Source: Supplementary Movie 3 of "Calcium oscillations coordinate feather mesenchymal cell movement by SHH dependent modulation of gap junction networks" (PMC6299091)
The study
The authors culture dorsal skin from chicken embryos and use calcium imaging, ion channel blockers and cell tracking to study how mesenchymal cells behave as feather buds elongate.

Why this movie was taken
It is one of a series testing for working voltage-gated calcium channels in buds of different stages. This one is Hamburger & Hamilton stage 35, in a one-bud-wide skin strip laid on its side so the bud is seen in profile. The skin was infected with a virus (RCAS) expressing the calcium sensor GCaMP6s (green, brighter when calcium rises) and mCherry (red, reference for expression level). Left: green and red merged. Right: the GCaMP6s/mCherry ratio in pseudocolour; the colour key is not in the frames. High-KCl solution (100 mM), which depolarises cell membranes, is washed in by slow bath perfusion during the recording; the moment is not stated. Confocal, warmed chamber. Printed clock 00:00:00 to 00:07:04, read as h:min:s. Scale bar 50 µm.

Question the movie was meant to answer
Does calcium change in the bud when KCl is applied, and if so where and when?

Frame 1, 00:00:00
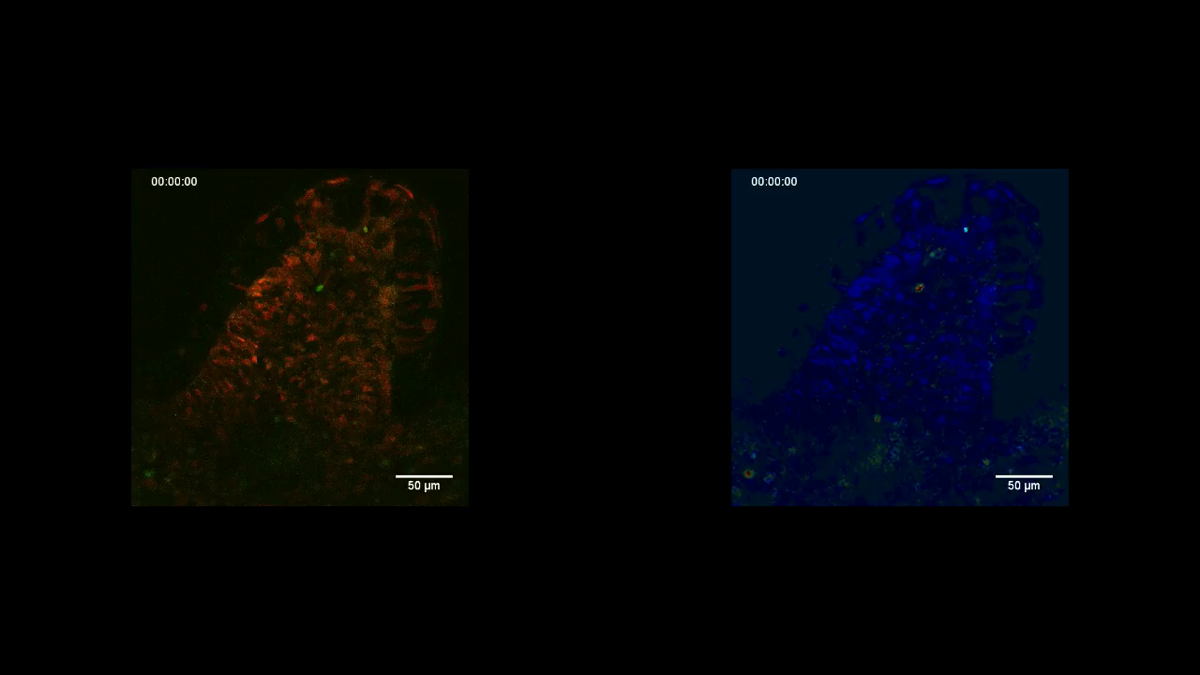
The feather bud is an outgrowth of embryonic skin, with an epithelial sheet wrapped around a core of densely packed mesenchymal cells. Signals passing between the two layers drive it to elongate, and in chick the bud normally tilts toward the tail, so the long sloping flank here is probably anterior and the steep one posterior. Like other cells, the mesenchymal cells keep cytosolic calcium far below the level outside, using pumps and a negative membrane potential set largely by potassium. High KCl collapses that potential. If a cell carries working voltage-gated calcium channels, they should open and let calcium in, raising GCaMP6s against the steady mCherry reference; cells without them should respond little.

At this moment the bud appears to be at rest. mCherry shows that cells in both the core and the covering layer carry the virus, yet the GCaMP6s/mCherry ratio is uniformly low, so the quiet is not simply missing sensor. The few exceptions are isolated: one strongly high cell in the upper core and a couple of weaker ones nearer the tip, which may be spontaneously active or damaged. The speckled ratio in the skin at the base, where mCherry is faint, is probably mostly noise. This gives the baseline for judging any coordinated response.

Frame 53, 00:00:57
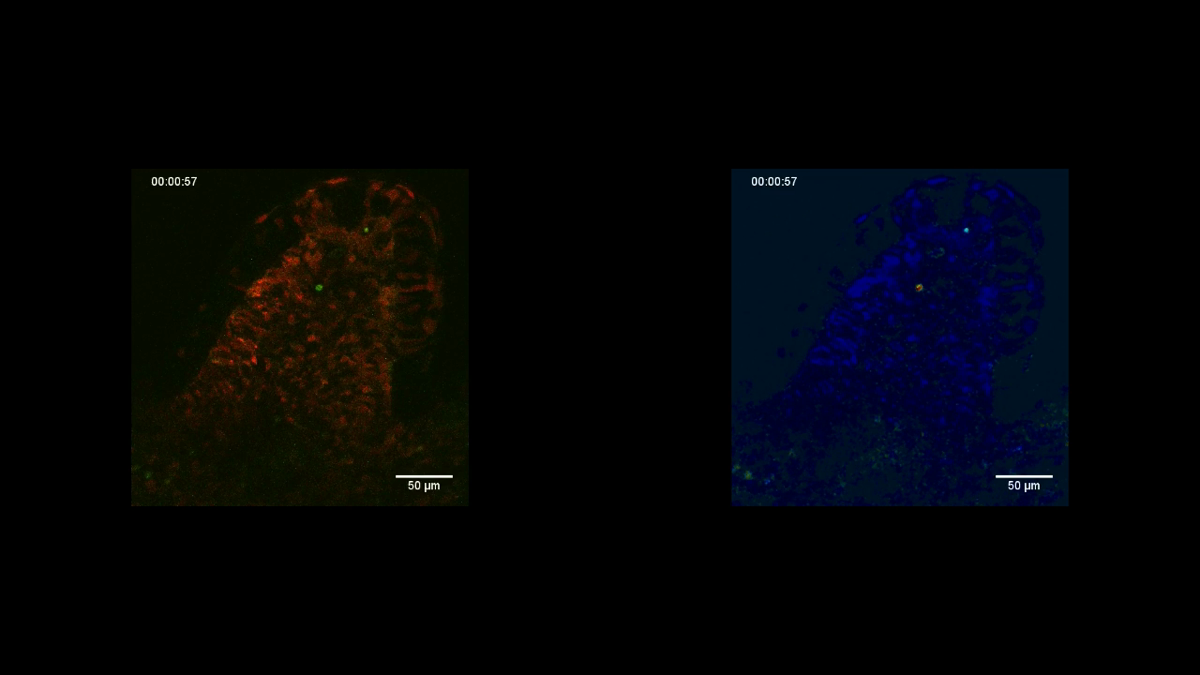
The bud mesenchyme stays near resting calcium for the whole first minute: neither the core nor the epithelium shows a coordinated rise in the GCaMP6s/mCherry ratio. Either KCl has not yet reached the cells in effective concentration, which is plausible with slow perfusion, or they have not responded; this interval cannot separate the two.

The exceptional cells now look less alike. One cell in the anterior core fires a real transient: its GCaMP6s roughly doubles at 0:09–0:12, is back to its starting level by about 0:18, and shows a weaker repeat near 0:25. The compact, strongly high cell in the upper core never falls back, and the small spot near the tip also persists. Spontaneous calcium spikes usually decay over seconds, so sustained elevation makes a damaged or dying cell that can no longer pump calcium out more likely, though autofluorescent debris is possible. The weaker, irregular cell between them dims within about ten seconds and stays faint, perhaps the tail of a spontaneous transient. None of these recruits its neighbours, so no calcium signal is visibly spreading between cells.

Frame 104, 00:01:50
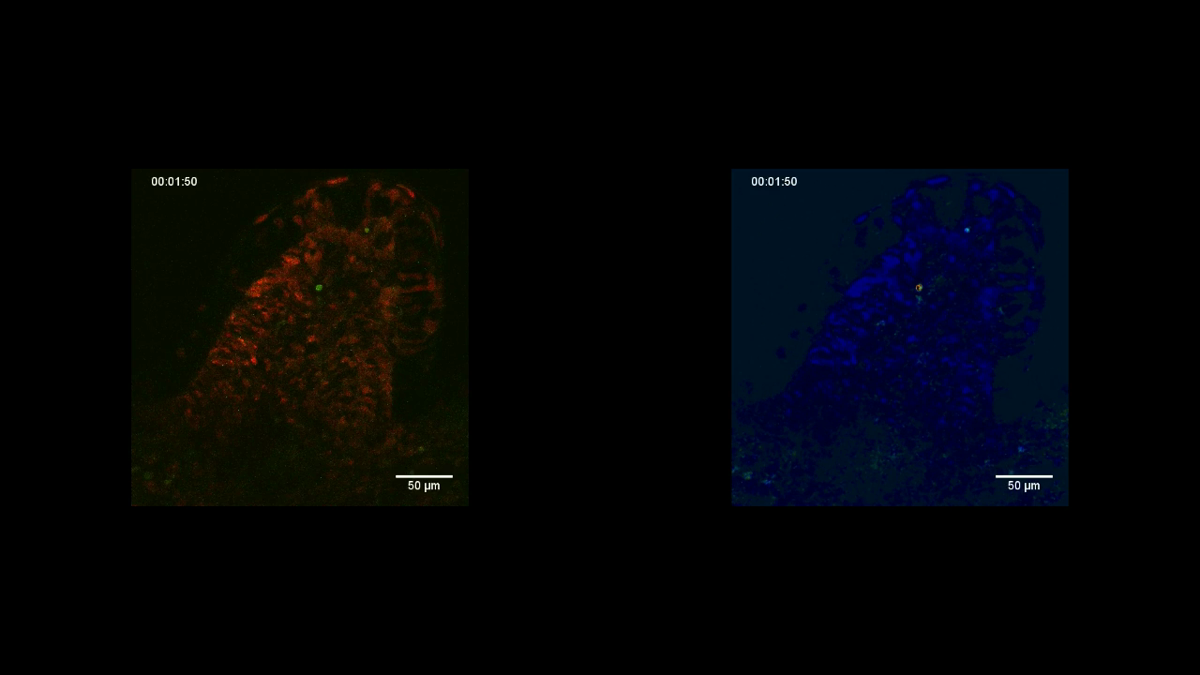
The bud is still close to resting calcium nearly two minutes in. The GCaMP6s/mCherry ratio shows no rise that many cells share, so there is still no visible sign of effective depolarisation, and late KCl arrival remains as plausible as lack of response. The baseline is not perfectly flat: since the start the mesenchyme's ratio has eased down by roughly a tenth, and the epithelium's by about half as much. Mesenchymal calcium may be settling after handling, although sensor bleaching could account for part of it.

Against this, a few scattered mesenchymal cells in the upper and anterior core flicker weakly. The anterior core cell that fired at about 0:10 rises again around 1:03–1:15 and at 1:38–1:53, each bout lasting some 10–15 seconds, and a small patch appears beside the persistently high cell at 1:50. Repeats in one place, with GCaMP6s itself brightening, make spontaneous calcium transients likelier than ratio noise. They are neither synchronised nor spreading, unlike what a bath-wide depolarisation should produce.

The irregular cell near the tip is detectable again at 0:57 and around 1:31, so weak intermittent activity fits better than a single decaying transient. The compact high cell never recovers, which further favours damage or debris.

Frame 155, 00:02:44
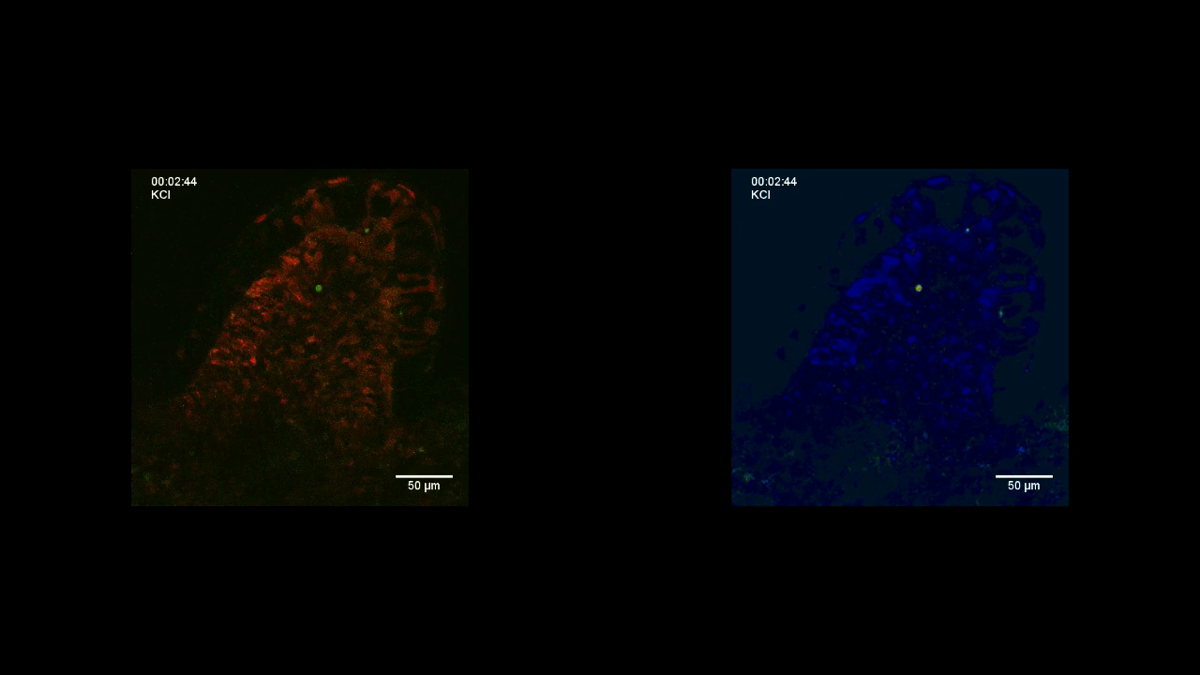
The bud stays at resting calcium even though KCl is now marked as on, from 2:00. Earlier notes offered KCl-treated but unresponsive cells as one reading of the quiet; the label instead makes the first two minutes most likely the pre-KCl baseline, with its weak flickers spontaneous.

Some 45 seconds into the KCl period, the GCaMP6s/mCherry ratio shows no shared rise in core or epithelium. Voltage-gated channels open within milliseconds of depolarisation, so any lag would come mainly from slow bath exchange and potassium diffusing into the packed tissue. Absence of channels therefore cannot yet be concluded.

The mesenchymal flickering does not build up; if anything it subsides. A faint patch beside the persistently high cell at 2:00 is gone by 2:06, and the anterior core cell that fired repeatedly stays quiet after about 2:06. One small spot in the posterior covering layer, faint since about 1:47, nearly doubles its GCaMP6s at 2:12 and then holds rather than spiking, without involving its neighbours. It is probably local activity or a compromised cell rather than the start of a KCl response.

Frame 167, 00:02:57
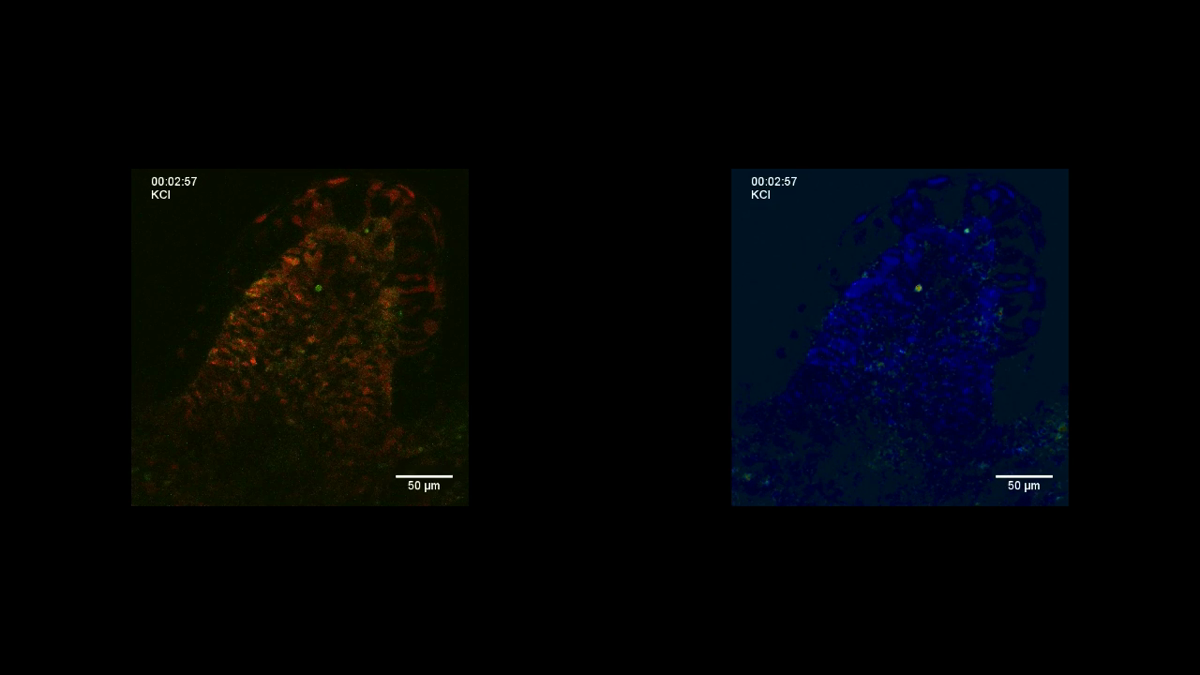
The bud mesenchyme begins its first shared calcium rise, about a minute after the KCl label appeared, so the earlier quiet now looks like delivery lag rather than missing channels. Faint scattered points in the core at 2:51 become more numerous by 2:54. By 2:57 GCaMP6s has brightened through much of the core, with the GCaMP6s/mCherry ratio highest in patches along the posterior margin, in the middle of the core and at a few points on the anterior edge. The GCaMP6s gain itself argues against ratio noise.

These patches appear almost together in separate places, which fits many cells depolarising past threshold and opening voltage-gated channels better than a wave relayed from one cell. Release from stores or coupling between cells could still contribute.

The epithelium over the tip and posterior face stays mostly low, although it carries mCherry and should meet the bath first. Its cells probably have few working channels, but a later response remains possible. The persistently high core cell barely changes.

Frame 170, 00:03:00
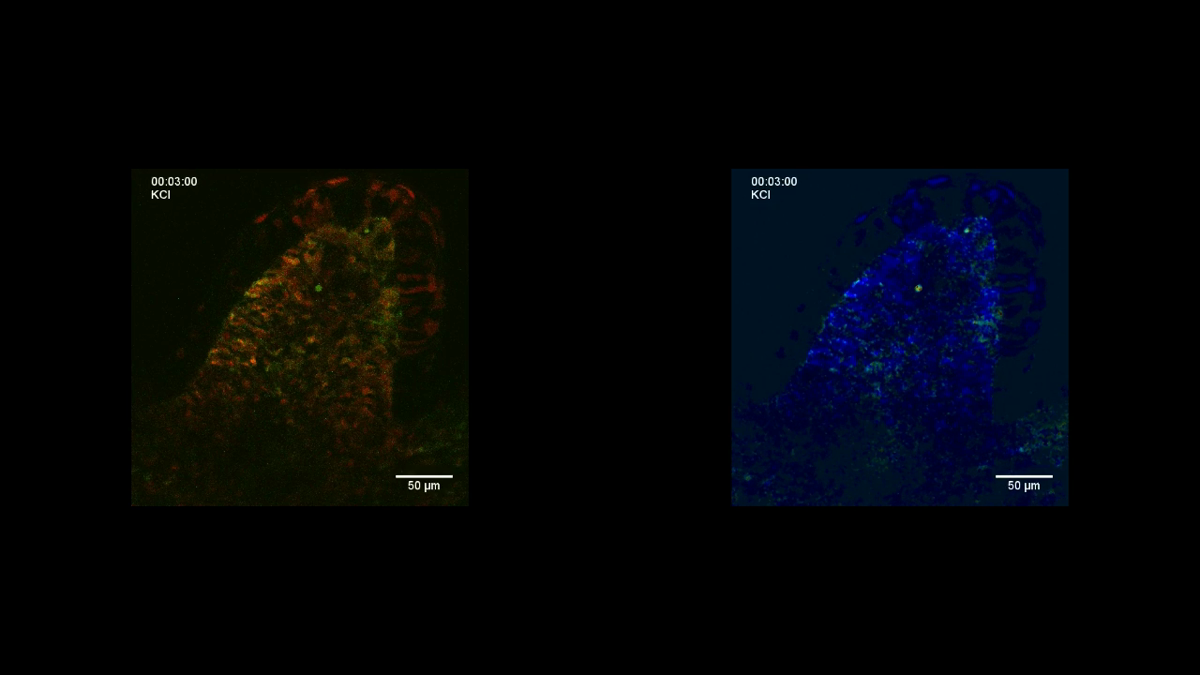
The mesenchymal calcium rise is now building steeply: within one roughly 3-second sampling step, many more cells join and those already active climb further. GCaMP6s brightens against little-changed mCherry, and the ratio is highest in the posterior core margin, in the mid-core patch and along the anterior edge, with new activity under the tip. Because the patches of 2:57 strengthen where they were while others appear apart from them, cells are probably crossing the opening threshold of voltage-gated channels individually as potassium climbs, rather than passing a wave along.

The upper core around the persistently high cell lags, as does the bud's base. The strong margins could mean that potassium reaches the outer mesenchyme first, but the mid-core patch does not fit simple inward diffusion in this plane, so cells may also differ in channel number or excitability. The tip and posterior epithelium still stays low despite its mCherry, strengthening the contrast between layers.

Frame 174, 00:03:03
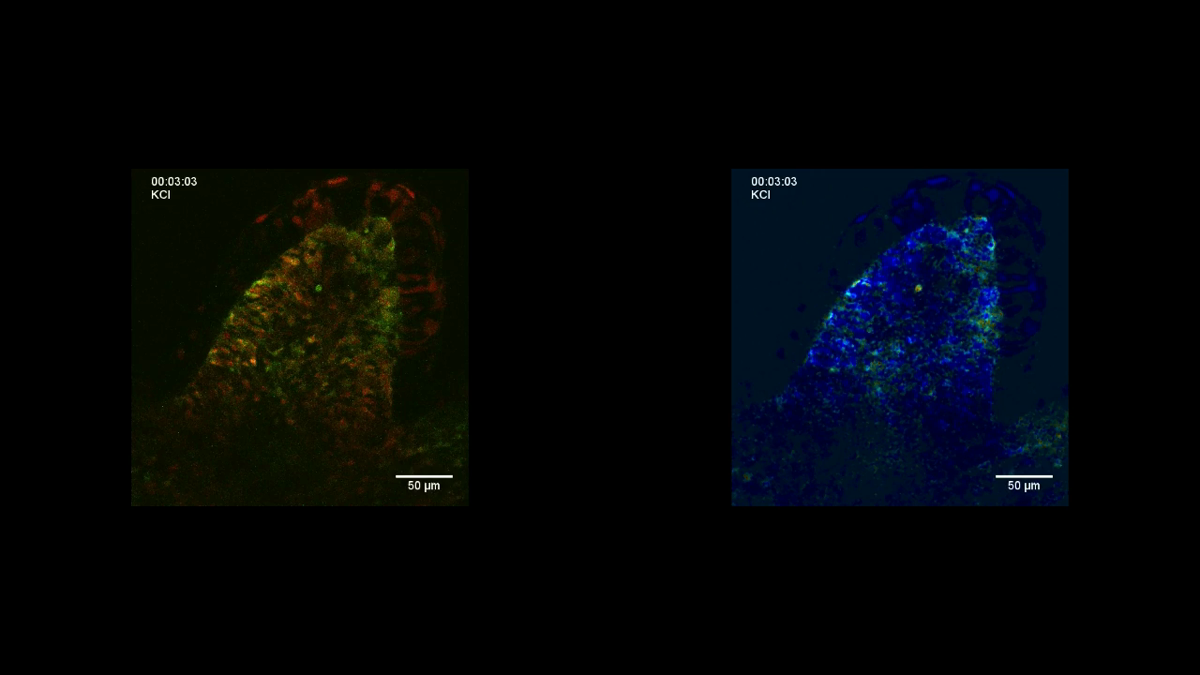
The mesenchyme's calcium rise makes its largest jump so far, within a single sampling step of about 3 seconds. Separate active patches are now merging: the GCaMP6s/mCherry ratio is raised along most of the posterior core margin from the tip to mid-height, across the mid-core and along the anterior edge, with GCaMP6s itself clearly brighter. Cells that were already active climb further and none visibly falls back, so calcium entry through voltage-gated channels is probably still outpacing pumping, perhaps helped by store release.

The tissue just under the tip rises in step with the posterior margin below it, so no signal is visibly travelling up or down that side. The upper core around the persistently high cell and the bud's base still lag. Rim plus mid-core activity again fits uneven potassium arrival combined with differing excitability better than a single travelling front.

The tip and posterior epithelium remains low right beside strongly responding mesenchyme. Late potassium delivery is now a poor explanation, so few functional channels, or channels already inactivated, is more likely.

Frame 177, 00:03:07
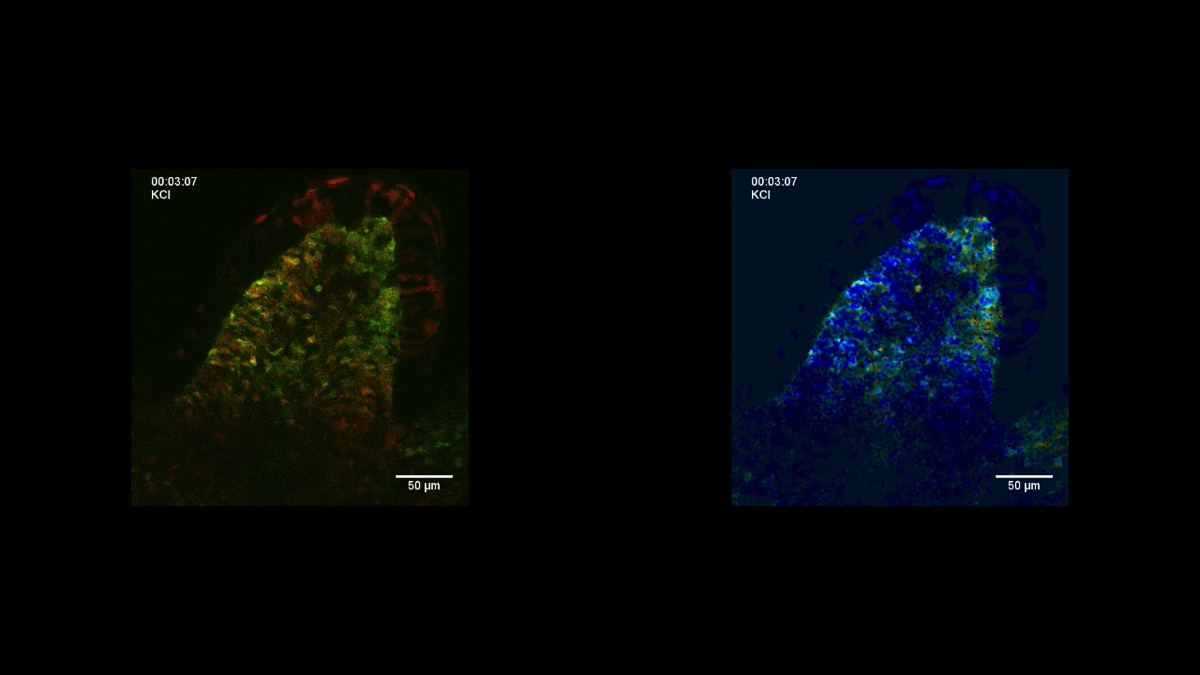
The mesenchyme's calcium keeps climbing in another large step, and the response is becoming lopsided. Cells along the posterior margin, from the tip to about mid-height, now have the highest GCaMP6s/mCherry ratios in the bud, roughly four times their resting level against about three and a half on the anterior side, and GCaMP6s itself is brighter there. Early potassium arrival on the posterior side is a poor explanation, because the anterior edge and mid-core left baseline no later, if anything a few seconds sooner. Posterior cells may carry more voltage-gated channels, be more excitable or buffer calcium less. The highest points are less certain, since dim mCherry inflates a ratio.

Strong patches on the posterior margin expand until nearly continuous, while the mid-core patch spreads locally. The upper core around the persistently high cell and the bud's base still lag, so the rise remains uneven rather than a single front.

The skin just behind the bud's base also rises, to about twice its resting ratio with GCaMP6s brightening. I called its speckle mostly noise, but this increase suggests some cells there respond too, despite faint mCherry. The bud epithelium stays low.

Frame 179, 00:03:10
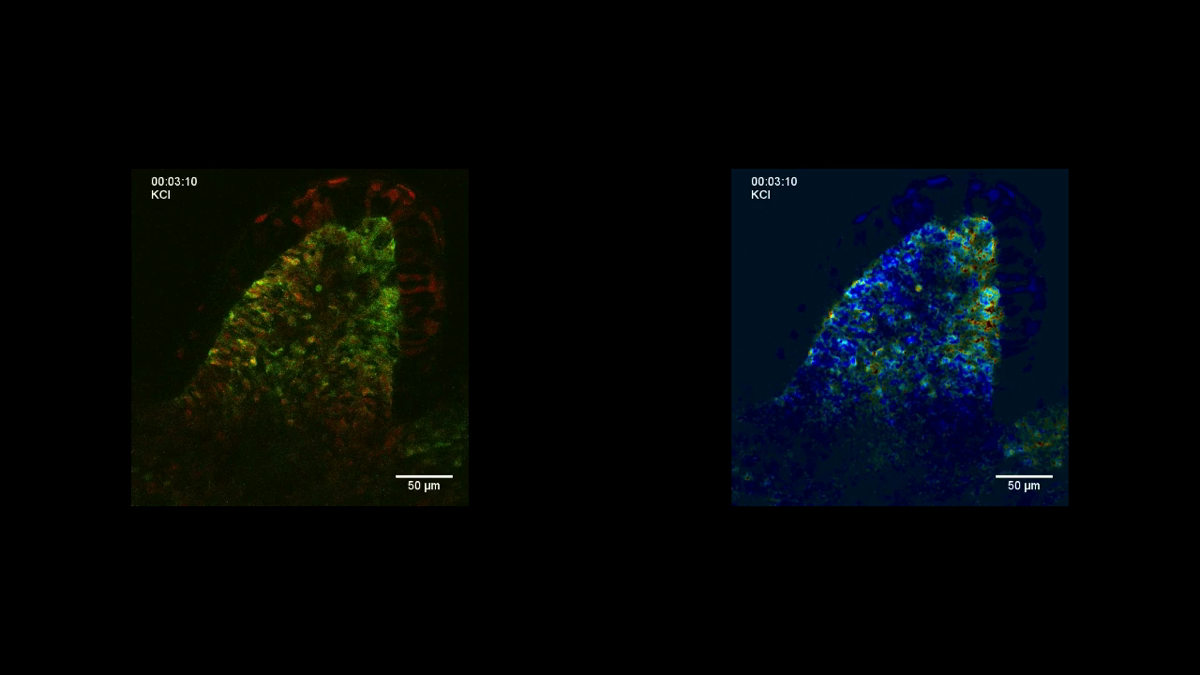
The mesenchyme is still taking in calcium faster than it clears it, and the response is now filling in between its earlier foci. Along the posterior side, cells climb further and the band of high GCaMP6s/mCherry ratio broadens into the core and extends toward the base. It now nearly meets the enlarging mid-core patch. This is what I would expect if rising potassium were bringing less excitable cells to threshold, although inward potassium diffusion or coupling between neighbours could also contribute.

The posterior bias looks more secure. A large, well-labelled cell on that margin also rises, and GCaMP6s itself strengthens there, so dim mCherry cannot explain it all. Anterior cells gain less, apart from a few points at the edge.

The lagging regions are joining, not silent: the core around the persistently high cell and the posterior mesenchyme near the base have both climbed since about 2:57 and now stand well over twice their resting ratio. They trail the flanks by several seconds, as deeper tissue would if potassium diffuses inward. The persistently high cell itself barely changes, consistent with damage or debris. The lowest mesenchyme gains only modestly, and the epithelium remains low.

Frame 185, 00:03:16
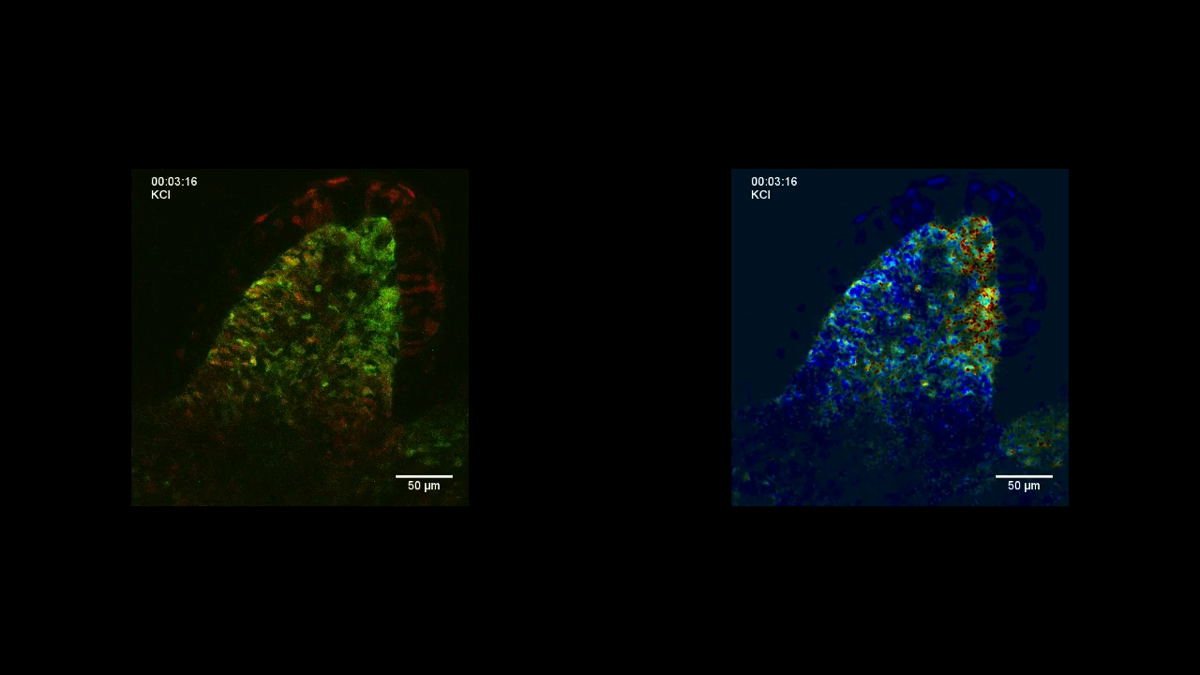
The posterior mesenchyme is still gaining calcium, and more single cells now stand out in the deeper core. Over two sampling steps, GCaMP6s and its ratio to mCherry strengthen from the tip down the posterior margin, and the high band thickens inward and joins the mid-core activity. Anterior cells gain little, with a few brightening at the edge, so the posterior bias widens.

One cell in the lower core becomes conspicuous by 3:13, and others below the persistently high cell by 3:16, while their immediate neighbours stay dimmer. These cells do not switch on in one step: their GCaMP6s has been climbing steadily since about 3:00 with the rest of the mesenchyme and has simply reached a higher level. Such cell-to-cell contrast suggests that cells differ in channel number, sensor level or calcium handling. It argues against calcium equalising freely between neighbours, but not against coupling: gap junctions could still share depolarisation through the tissue, and dye does pass between cells in chick skin of these stages (PMC11161087).

The skin behind the base reaches about two and a half times its resting ratio and levels off. The bud's lowest mesenchyme rises only modestly, and the epithelium stays low beside the strongest responders.

